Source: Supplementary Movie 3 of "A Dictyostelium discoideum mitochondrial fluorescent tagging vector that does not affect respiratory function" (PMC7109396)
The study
The authors build a plasmid, REMIT, that expresses a red fluorescent protein (mRFPmars) carrying at its N-terminus a 33-residue mitochondrial localization sequence taken from the D. discoideum protein GcvH1, an enzyme-complex component of the mitochondrial matrix. They put it into wild-type (AX3) cells and test it as a tool for imaging mitochondria.

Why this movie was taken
It is one of several live-cell recordings testing the reporter on different microscopes. Here living REMIT-expressing wild-type cells are under agar and imaged by inverted fluorescence microscopy (Olympus IX71). Single panel; red is mRFPmars fluorescence, and no other marker is shown. No drug or other treatment is mentioned. One image per second; the printed clock runs from 00:00 to 00:59, read as minutes:seconds, and each image is repeated over several video frames. Scale bar 5 µm.

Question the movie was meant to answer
Where in a living cell does the red signal lie, what do any labelled structures look like, and can they be followed over time?

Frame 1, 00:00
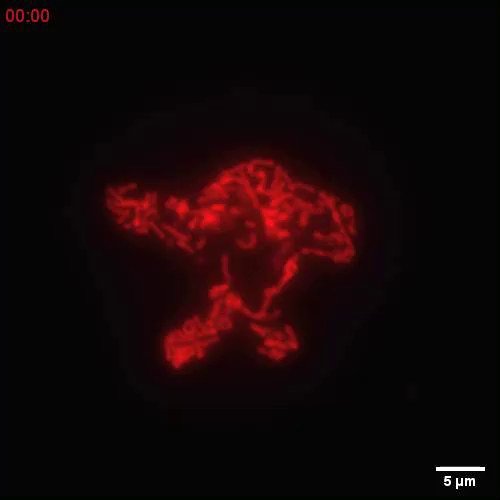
A Dictyostelium amoeba, flattened under agar, is showing its mitochondria. The REMIT protein is made in the cytosol, and its GcvH1 leader should be read by the import machinery, which threads the mRFPmars through both mitochondrial membranes into the matrix. In other eukaryotes, import of this kind depends on the inner-membrane potential and the leader is usually cleaved off. The signal therefore reports where imported protein has accumulated, not respiration itself. Mitochondria supply ATP for crawling and are reshaped by fission, fusion and transport; in Dictyostelium, microtubules set their speed, while actin affects how many move (PMC4801864). The movie asks whether the reporter stays confined to these organelles and whether single ones can be tracked second by second.

At the start, mRFPmars fills many short rods and curved tubules, roughly half a micrometre wide and one to a few micrometres long, plus a ring about 1 µm across near the top of the left small lobe. The sparse centre still carries a haze about a third as bright as the organelles. Out-of-focus light probably accounts for most of it, so efficient import fits, but unimported protein cannot be excluded. The organelles crowd into several lobes spanning about 25 µm, joined by narrow strands, and leave large central areas nearly empty. Those areas probably hold the nucleus or vacuoles, but neither is labelled, nor is the cell edge, so the lobes map the mitochondria rather than the cell's outline. The brightest patches are probably stacked mitochondria, since widefield light sums through depth.

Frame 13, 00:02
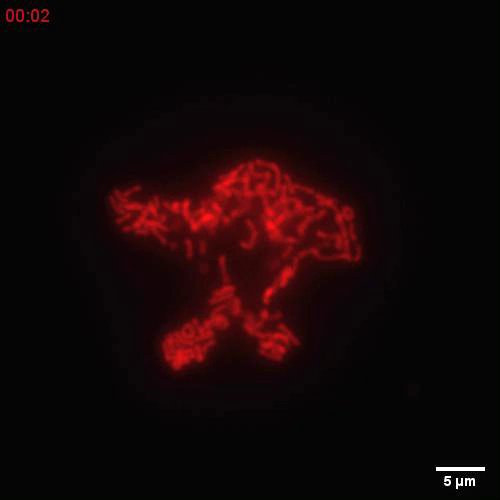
The mitochondria are being rearranged within two seconds, while the cell's overall layout holds. The chain running from the large lobe toward the two smaller ones looks continuous at first, breaks into beads by 00:01, and has clear gaps by 00:02. Fission could do this, but several breaks appearing almost together fit better with separate mitochondria, lined up end to end, drifting apart or tilting out of focus. The earlier "narrow strands" are therefore probably, at least in part, files of organelles rather than continuous tubules.

The curved tubule bridging the smaller lobes is also no longer traceable, and the long one crossing the large lobe is lost from view by 00:01. By contrast, a hooked mitochondrion in the sparse centre stays recognisable as it straightens slightly, so isolated ones can be followed. Mitochondria at the right-hand margin shift outward by roughly half a micrometre, a pace that either motor transport or cytoplasmic flow could produce. mRFPmars remains in the organelles throughout.

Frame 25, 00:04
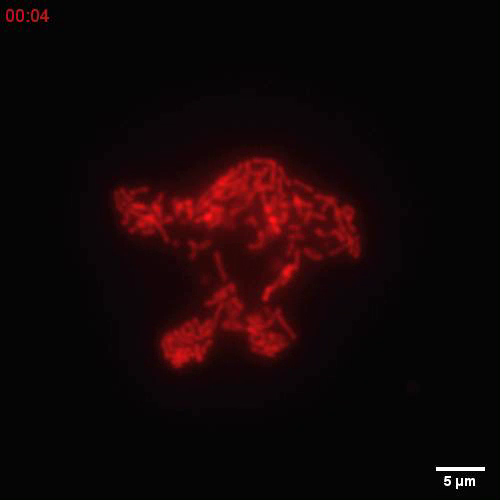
The mitochondria keep reshuffling locally while the lobes hold their places, so most of this motion is probably individual transport and cytoplasmic flow rather than movement of the whole cell. Most change comes between 00:03 and 00:04. The long line along the lower margin of the large lobe, still continuous at 00:03, becomes separate short pieces. Meanwhile mitochondria appear across the gap between the two smaller lobes. Losses and gains this quick fit organelles sliding or changing depth better than fission and fusion, though neither is excluded.

A single rod nearly 3 µm long in the sparse centre pivots about its lower end, its tip swinging roughly half a micrometre. It stays straight, as it might if pulled or pushed at one end, but flow could also turn it. The hooked mitochondrion drifts about 1 µm into the crowded column beside it and becomes harder to separate. Below the left lobe, two parallel rods now form a Y, either touching, overlapping or fused. The intervening spaces stay dim, so mRFPmars remains mitochondrial.

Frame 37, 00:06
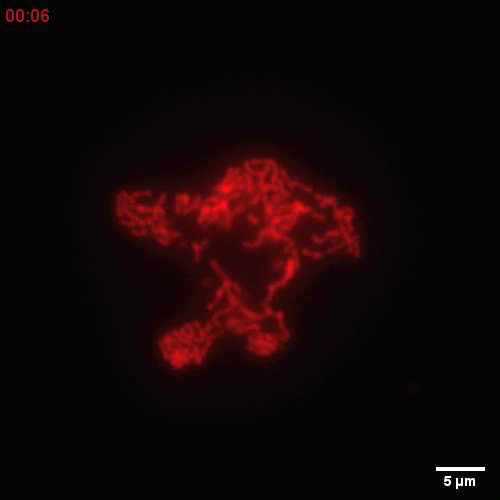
The mitochondria are lining up into longer files that link the lobes, the reverse of the breaking-up seen earlier. By 00:06 the chain on the right of the sparse centre bows outward, meets the large lobe above and nearly reaches the small lobe below, where a separate piece had appeared at 00:05. The straight rod no longer just pivots: it tilts and shifts about 1 µm toward the lower lobes, joining a line of roughly 7 µm. Transport along shared microtubule tracks could align them this way, but end-to-end contact is not proof of fusion, which would need matrix mixing.

In the right small lobe, mitochondria now surround a dark, rounded space about 2 µm across, first evident at 00:05. An unlabelled vacuole may be displacing them, or they may simply have rearranged. The Y-shaped pair keeps its form while drifting, which favours attachment over chance overlap. mRFPmars stays mitochondrial.

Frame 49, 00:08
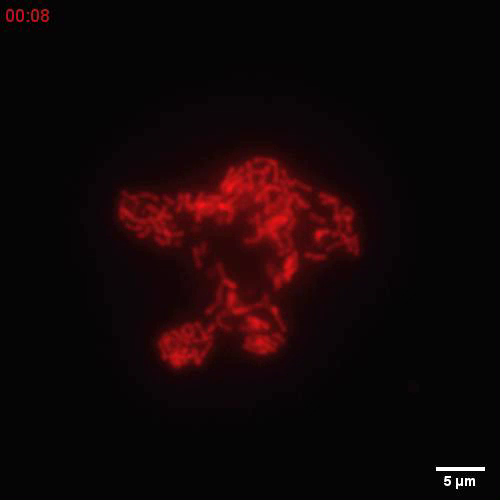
The mitochondrial files linking the lobes come apart again, so these alignments last only a second or two, more like passing traffic than a stable fused network. By 00:07 the long diagonal line has broken up: its upper rod is replaced by a compact knot, while a tubule now runs crosswise above the small lobes. By 00:08 the knot has opened into short angled rods. The bowed chain on the right still reaches downward at 00:07, then loses its lower end, leaving a bright cluster and a gap of roughly 2 µm. Sliding, folding or a change of depth could each explain this; fission is possible but not shown.

The rounded dark space in the right small lobe loses its outline by 00:07 as mitochondria occupy part of it, which favours rearrangement over the fixed vacuole considered earlier. The Y-shaped pair now looks like two nearly parallel rods, weakening the case for attachment. Mitochondria also close ranks between the left and large lobes, while mRFPmars remains confined to them.

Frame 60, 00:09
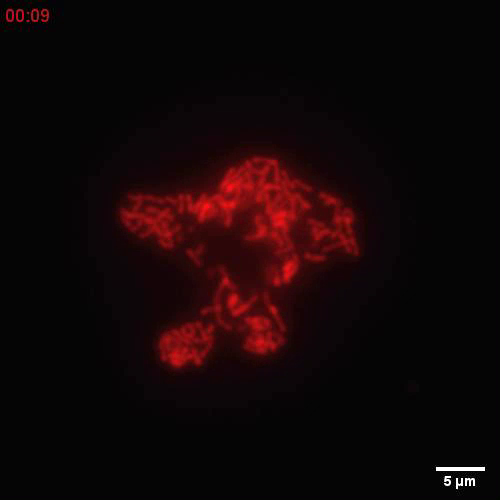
Mitochondria in the strand above the small lobes keep pivoting and parting within a single second, so their contacts look temporary. The crosswise tubule that seemed to meet the file on its right now tilts upward and stands apart by about 1 µm, while its other end stays beside a bright, compact mitochondrion, giving a check-mark shape. A hinge-like swing fits one end being held or pulled while the other is free, but the attachment is a guess, and fission is not needed to explain the gap. Beside it, short angled pieces give way to a curved line about 5 µm long, either one tubule coming into focus or several lined up.

The pair below the left lobe forms a Y again, so its parallel look at 00:08 should not have counted much against attachment; turning or tilting could explain both. Dense clusters in the large lobe loosen into separate rods, whereas the left small lobe hardly changes, so mobility is uneven across the cell.

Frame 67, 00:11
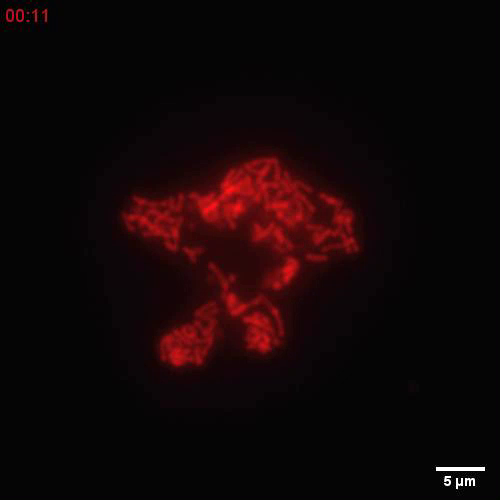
Mitochondria in the strand between the large lobe and the two small ones are changing partners again. By 00:10 the curved line of about 5 µm has come apart into short rods, which favours several organelles lined up over one tubule. By 00:11 its upper part has straightened into a rod over 3 µm long that reaches the bright, compact mitochondrion. The lower pieces have probably joined the left small lobe, whose upper edge now extends about 2 µm toward the strand, so that lobe is less static than it seemed at 00:09.

The free arm of the check mark swings back to meet the file on its right, arching over the right small lobe. The gap has thus closed within two seconds, as expected for passing contact, though fusion cannot be excluded. Links from the large lobe to the bright cluster and to the left lobe thin or open.

The Y below the left lobe turns but keeps its three arms, strengthening the case for attachment or a branched mitochondrion.

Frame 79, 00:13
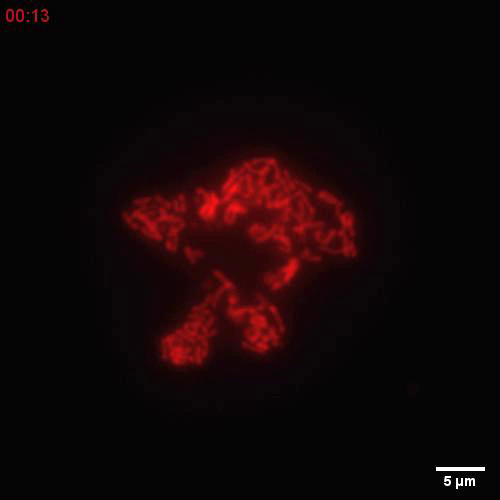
The mitochondria between the large lobe and the two small ones switch partners again, mostly within the single second to 00:12. The upper rod loses its contact with the bright, compact mitochondrion, while a file from the left small lobe extends roughly 2 µm up to it, forming a branched junction. By 00:13 that file runs almost unbroken into the rod. Movement along a shared microtubule track could produce this, but flow is also possible, and nothing shows that the membranes have joined.

The arch over the right small lobe breaks by 00:12, when the compact mitochondrion curls into a hook and the check mark's arm is no longer distinct. By 00:13 mitochondria bridge from the hook to the lobe's upper edge. A contact this brief favours touching over fusion. Mitochondria also draw apart between the left and large lobes, leaving a gap of about 1.5 µm, while blurred patches in the large lobe resolve into rods, probably by spreading or changing depth. The Y keeps its notched form but its arms are less distinct.

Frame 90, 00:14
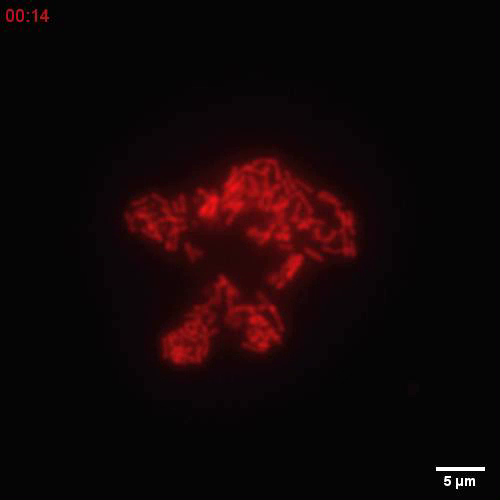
The mitochondria between the large lobe and the two small ones rearrange again within one second. The nearly unbroken file at 00:13 does not last: the straight upper rod is no longer distinct, and by 00:14 shorter pieces form a peak whose two limbs descend toward the small lobes, with its tip shifted by just under 1 µm, mostly toward the right small lobe and only slightly down. Folding, sliding or tilting could each do this, and so brief an alignment again argues against a fused tubule. Along the top of the right lobe, the mitochondria now form a smooth arch.

The bright cluster right of the sparse centre resolves into roughly parallel rods 2–3 µm long, supporting the idea that bright patches are stacked mitochondria rather than organelles with unusually high import. Along the inner margin of the large lobe, curled forms give way to straighter, angled rods, probably by turning or uncurling. The Y stays put with its notch, while mRFPmars remains mitochondrial.

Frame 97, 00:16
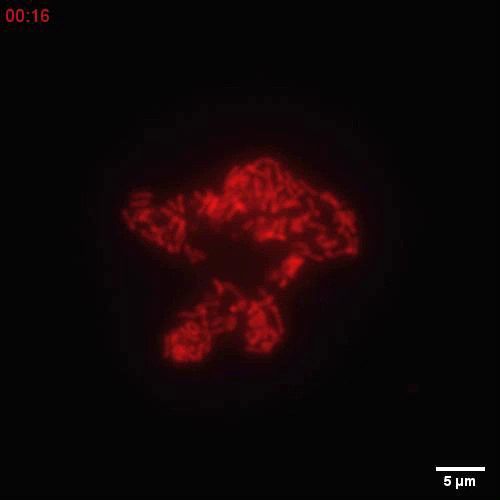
The mitochondria between the two small lobes trade one set of contacts for another. By 00:15 the peak's limbs loosen into short pieces and the smooth arch over the right lobe breaks up, so that arch was probably several organelles briefly aligned. By 00:16 a bent line about 3 µm long slopes from the old peak toward the right lobe, while short rods spread out from the top of the left lobe into the gap. Sliding along tracks or cytoplasmic flow could both do this; neither fusion nor fission is needed.

In the large lobe, the bright patch on its left side, set apart at 00:14, merges with its neighbours by 00:15, and mitochondria along its lower right margin join into a nearly continuous line by 00:16. The left lobe's outer end now shows short rods lying side by side, so it too is rearranging. The parallel rods right of the centre blur back into a compact cluster, probably by tilting or overlapping. The Y persists beside the left lobe, and mRFPmars stays mitochondrial.

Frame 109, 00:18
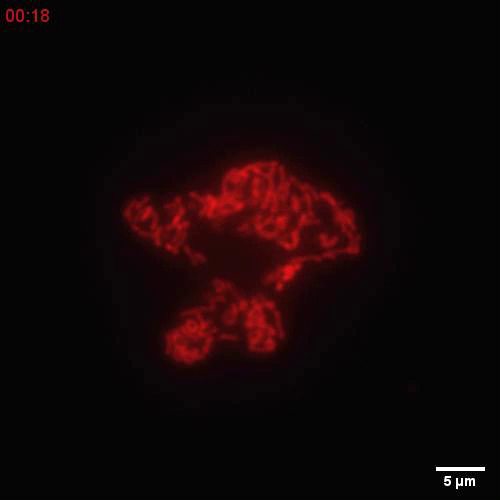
The mitochondria along the lower margin of the large lobe now link up with the cluster beside the sparse centre. At 00:17 that cluster loosens into slanting rods; by 00:18 the inner end of the margin's line has come down to meet it, leaving a thin, almost unbroken strand of about 6 µm. Shared microtubule tracks or a narrow corridor of cytoplasm could align them this way, and earlier files broke up within seconds, so fusion should not be assumed.

Elsewhere, rods give way to curved outlines. The parallel rods at the outer end of the left lobe become a loop by 00:17, and rings appear along the large lobe's inner margin by 00:18. The 1 µm ring near the top of the left small lobe, seen since 00:00, is still traceable at 00:17, so at least one ring is lasting. These may be bent mitochondria or several rods around an unlabelled vesicle; ring-shaped mitochondria can signal stress in other cells, but this movie cannot test that.

Between the small lobes, the bent line shortens into a knot by 00:17, and a single rod nearly 2 µm long stands alone by 00:18. The Y persists.

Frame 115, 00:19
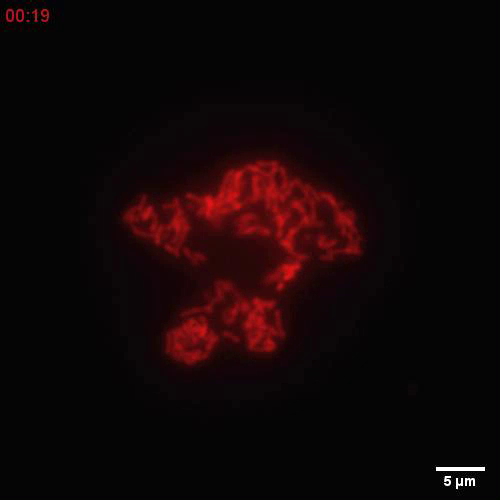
The mitochondria of the thin strand part within one second, and the cluster beside the sparse centre changes its link to the large lobe. The outer pieces stay near the lobe's right tip, leaving a gap of roughly 1.5 µm, while a file along the lobe's inner margin now runs down to the cluster. The 6 µm strand was therefore probably separate organelles briefly aligned, though rapid fission cannot be excluded.

The rings along that margin also open: the clearest gives way to flat, curved rods, and the rounded outline at the lobe's upper left becomes slanting lines. Such short lives favour bent or overlapping rods for these rings. The ring in the left small lobe is different: it kept its shape for about 17 seconds and only now becomes hard to separate from its neighbours, so a stable ring-shaped mitochondrion, or one wrapped around a vesicle, remains possible there.

Between the small lobes, the lone rod tilts in place, so it can still be followed, and short mitochondria line up from the left lobe toward the strand above. The Y holds its position, and mRFPmars stays mitochondrial.

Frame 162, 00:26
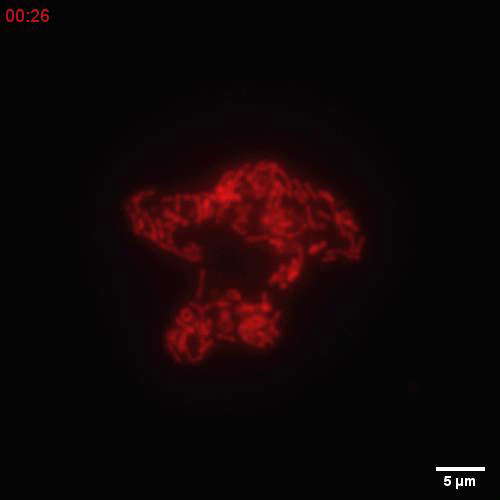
A mitochondrion leaves the left small lobe for the sparse space above it, the clearest case so far for directed transport. A short tip protrudes at 00:24; by 00:25 a straight rod about 3 µm long reaches toward the left lobe, its tip having advanced nearly 2 µm. At 00:26 the tip slows while the lower end draws away from the small lobe. Movement along its own axis, in a burst while its neighbours largely stay behind, fits motor-driven travel on a microtubule better than flow. Organelles in Dictyostelium are reported to run at 1.4–2.8 µm/s, though microtubules themselves also sweep sideways at about 1 µm/s (PMC7140473), and none is labelled here.

Behind it, the dense small lobe opens around a larger dark hollow, and a ring about 1 µm across sharpens at 00:25–00:26, near where the earlier ring was lost; whether it is the same one cannot be told. A strand now bridges the two small lobes. The file to the cluster beside the sparse centre parts by 00:20 and is replaced by a curved one at 00:26. The Y is now a rounded knob ending the left lobe's lower file, so it can no longer be followed as one branched mitochondrion.

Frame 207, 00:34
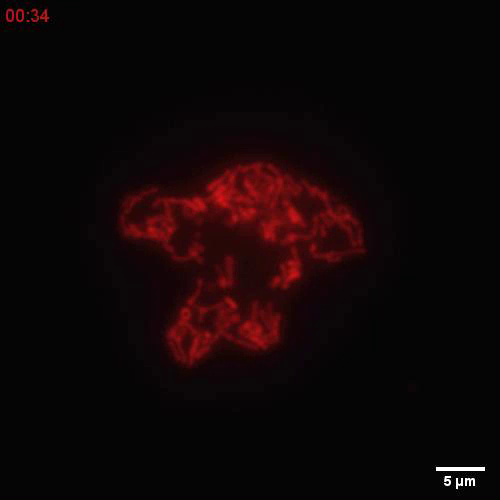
The rod that seemed to leave the left small lobe goes back. From 00:28 its tip retreats roughly 1 µm, its lower end rejoins the lobe by 00:30, and it then stays there, so the departure I described at 00:26 was only an excursion. A reversal along its own axis fits opposing motors or a tether, although flow could also carry it back.

A second mitochondrion makes a clearer exit from the strand between the small lobes. A peak forms there at 00:29, a rod protrudes by 00:30, and by 00:31 its tip has advanced about 3 µm, some 2 µm of it in the last second. Its lower end still abuts a bright body on the strand until 00:32. By 00:33 it is free, and it stalls in the sparse centre as paired or folded rods. Such a run and pause suggests microtubule transport.

The 1 µm ring blurs around 00:31 but is clear again in the same place at 00:34. With the earlier one that lasted about 17 seconds, this makes a second long-lived ring in that lobe, perhaps a bent mitochondrion or one wrapped around a vesicle. Mitochondria now line dark spaces in the left lobe and the large lobe's right tip, perhaps displaced by unlabelled vacuoles.

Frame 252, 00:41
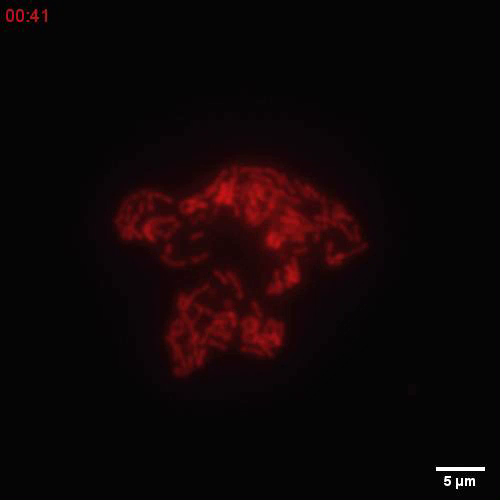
The mitochondrion rooted in the left small lobe first slides out again, then swings. Its tip re-extends just over half a micrometre by 00:36 and stays upright until 00:38; then it leans over, leaving an arc of roughly 3 µm by 00:41 whose lower end remains in the lobe. Back-and-forth sliding fits the opposing motors, and the held base the tether, both suggested at 00:34; flow or a sweeping microtubule could move the free end. The mitochondria that escaped into the sparse centre turn from an upright pair into two slanting rods by 00:38, still within about 1 µm of where they stalled, so no second run follows.

The forked end of the left lobe's lower file comes apart between 00:36 and 00:38, leaving a short rod alone about 2 µm away. Fission would look like this, but so would touching organelles parting.

The strand joining the small lobes breaks by 00:38. Mitochondria at the left one's tip advance about 1 µm, while the right one's upright rods fold into a compact mass. The 1 µm ring lasts until 00:40, then becomes an unresolved knot.

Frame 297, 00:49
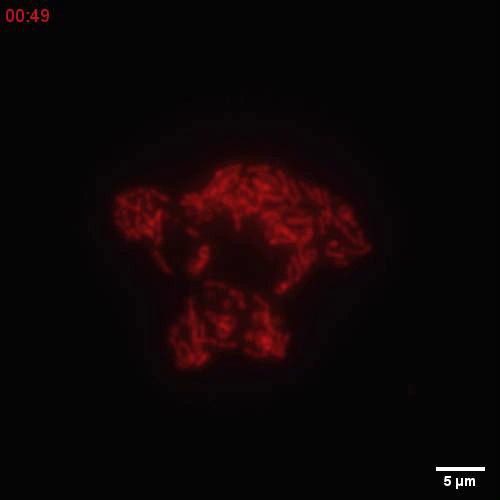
A mitochondrial body leaves the left small lobe, and this time it stays out. A column pushes up by 00:43, thickens into a knot on a thin stalk at 00:44, and stands free at 00:45 as a thick rod about 3 µm long, its tip having advanced roughly 3 µm in two seconds. It then only turns upright, so it repeats the run and pause seen earlier, as expected if motors move it along a microtubule. The end of the left lobe's lower file had come away as a short rod by 00:42; it lay just ahead at 00:43 and is no longer separate at 00:44, so the thick body may be two mitochondria side by side; fusion is not shown. The short rod that parted from that file earlier stays on its own nearby throughout. The swinging arc shrinks to a stub by 00:43, so its tether cannot be tested further.

The pair in the sparse centre bends into an arch above the small lobes, while the left lobe's lower file straightens into a hanging rod. The cluster beside the sparse centre stretches out and rejoins the large lobe by 00:49. Short rods fill the left lobe's dark spaces, weakening the idea of fixed vacuoles there.

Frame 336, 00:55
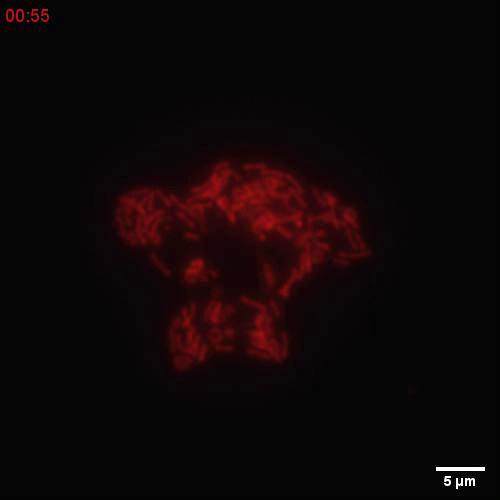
Mitochondria cross from the large lobe's inner file toward the right small lobe, then the contact fails within a second. The file reaches down to make a nearly continuous bridge by 00:51; at 00:52 it parts, and its lower end bends inward as a hook. By 00:54 a rod about 2 µm long lies in the sparse centre beside the file, probably a neighbour peeling away, though fission at the bend is possible.

The thick body that left the left small lobe stays out. It tilts and shortens into a compact knot by 00:52, drifting about 1 µm, so it folds or turns rather than running again. The arch below it breaks into pieces: one curls up toward the knot, while a rod slides to the right small lobe. The knot looks multi-part by 00:54, supporting several clustered mitochondria.

A file reconnects the left and large lobes from 00:52. Below the left lobe, the hanging rod hardly moves, perhaps anchored. mRFPmars stays mitochondrial.

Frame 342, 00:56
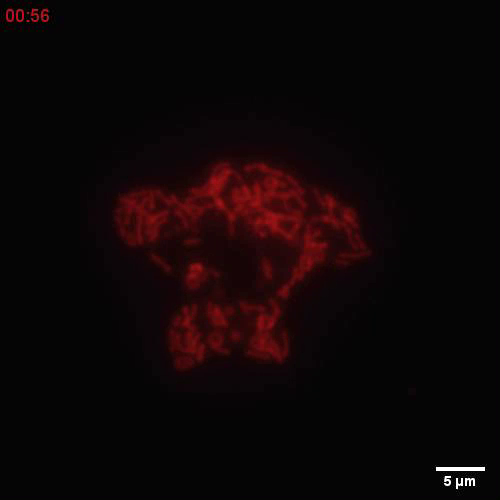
The mitochondria of the large lobe spread into a more open mesh within one second. Its blurred central mass resolves into separate rods, and along the inner margin several meet in a Y whose stem, about 1.5 µm long, points into the sparse centre. Spreading or a change of depth could each do this, and the junction may be overlap rather than a branched organelle. Beside the stem, mitochondria now arch over a dark space about 2–3 µm wide, perhaps displaced by something unlabelled.

The file to the right small lobe nearly rebuilds the bridge that failed at 00:52: its lower end stays put while rods at the lobe's top line up beneath it. Repeated contact at the same place favours a shared track or cytoplasmic corridor over fusion.

Between the small lobes, a ring just over 1 µm across persists while neighbouring fragments shift. The knot lengthens slightly in place, without another run, and the hanging rod barely moves, consistent with anchoring. mRFPmars stays mitochondrial.

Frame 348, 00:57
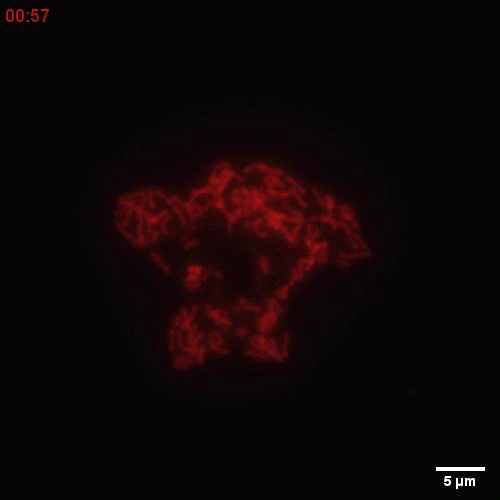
The mitochondria complete the bridge between the large lobe and the right small lobe. The inner file barely moves; rods at the top of the small lobe gather beneath its lower end into a thick, compact body, closing the remaining gap. That body in turn draws apart from the rest of the lobe. Contact is thus gained on one side and loosened on the other, which favours organelles shifting along a shared track or corridor over a tubule growing or fusing, though no track is labelled.

In the large lobe, the central rods crowd into a rounded cluster about 3 µm across, and the Y's stem shortens to a stub. So brief a junction weakens the case for a branched organelle and suggests overlap or tilting.

In the sparse centre, the short crosswise rod near the left lobe tilts, and the one beside the inner file looks more compact, probably by turning. The knot and hanging rod hold their places, and the small ring persists less sharply. mRFPmars stays mitochondrial.

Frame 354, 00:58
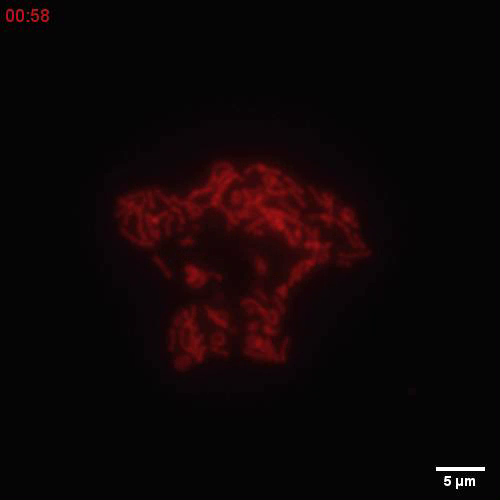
The mitochondria of the right small lobe unfold and regroup within one second. The thick, compact body beneath the bridge opens into several curved rods, the uppermost bending over like a hook, so it was probably stacked or folded organelles rather than one swollen mitochondrion. These rods now reach back toward the rest of the lobe, partly closing the gap opened at 00:57, while the bridge to the large lobe stays nearly continuous. The loose fragments between the small lobes are no longer separate, probably having shifted about 1 µm into the right lobe, and a gap of roughly 1.5 µm is left. Flow or short-range transport could do this; fusion is not shown.

In the large lobe, the rounded cluster becomes a slanting band of rods with a ring at one end, so that cluster was also a passing arrangement. The knot turns wedge-shaped without travelling, the small ring sharpens again, and the hanging rod hardly moves. mRFPmars stays mitochondrial.

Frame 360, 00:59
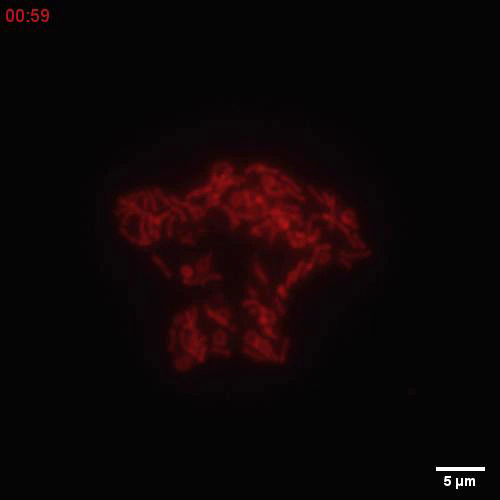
The knot in the sparse centre comes apart within one second, showing that it was a cluster of mitochondria, as suspected at 00:54. A round body about 1 µm across stays beside the hanging rod, while several thin rods fan out next to it, still close together. Untangling or tilting would do this without fission. The mitochondrion beside the inner file also changes from a short blob to a slanting rod nearly 2 µm long, probably by tilting into the focal plane.

The bridge now loosens at its upper end: the file keeps its course, but a gap of up to 1 µm separates it from the large lobe's margin, where the slanting band has broken into curled pieces. The hooked rods below draw together again, and the small ring loses its clear centre.

The hanging rod holds still. Over the minute, mRFPmars stayed mitochondrial; isolated organelles could be followed for seconds, crowded ones could not, and no fusion or fission was proven.

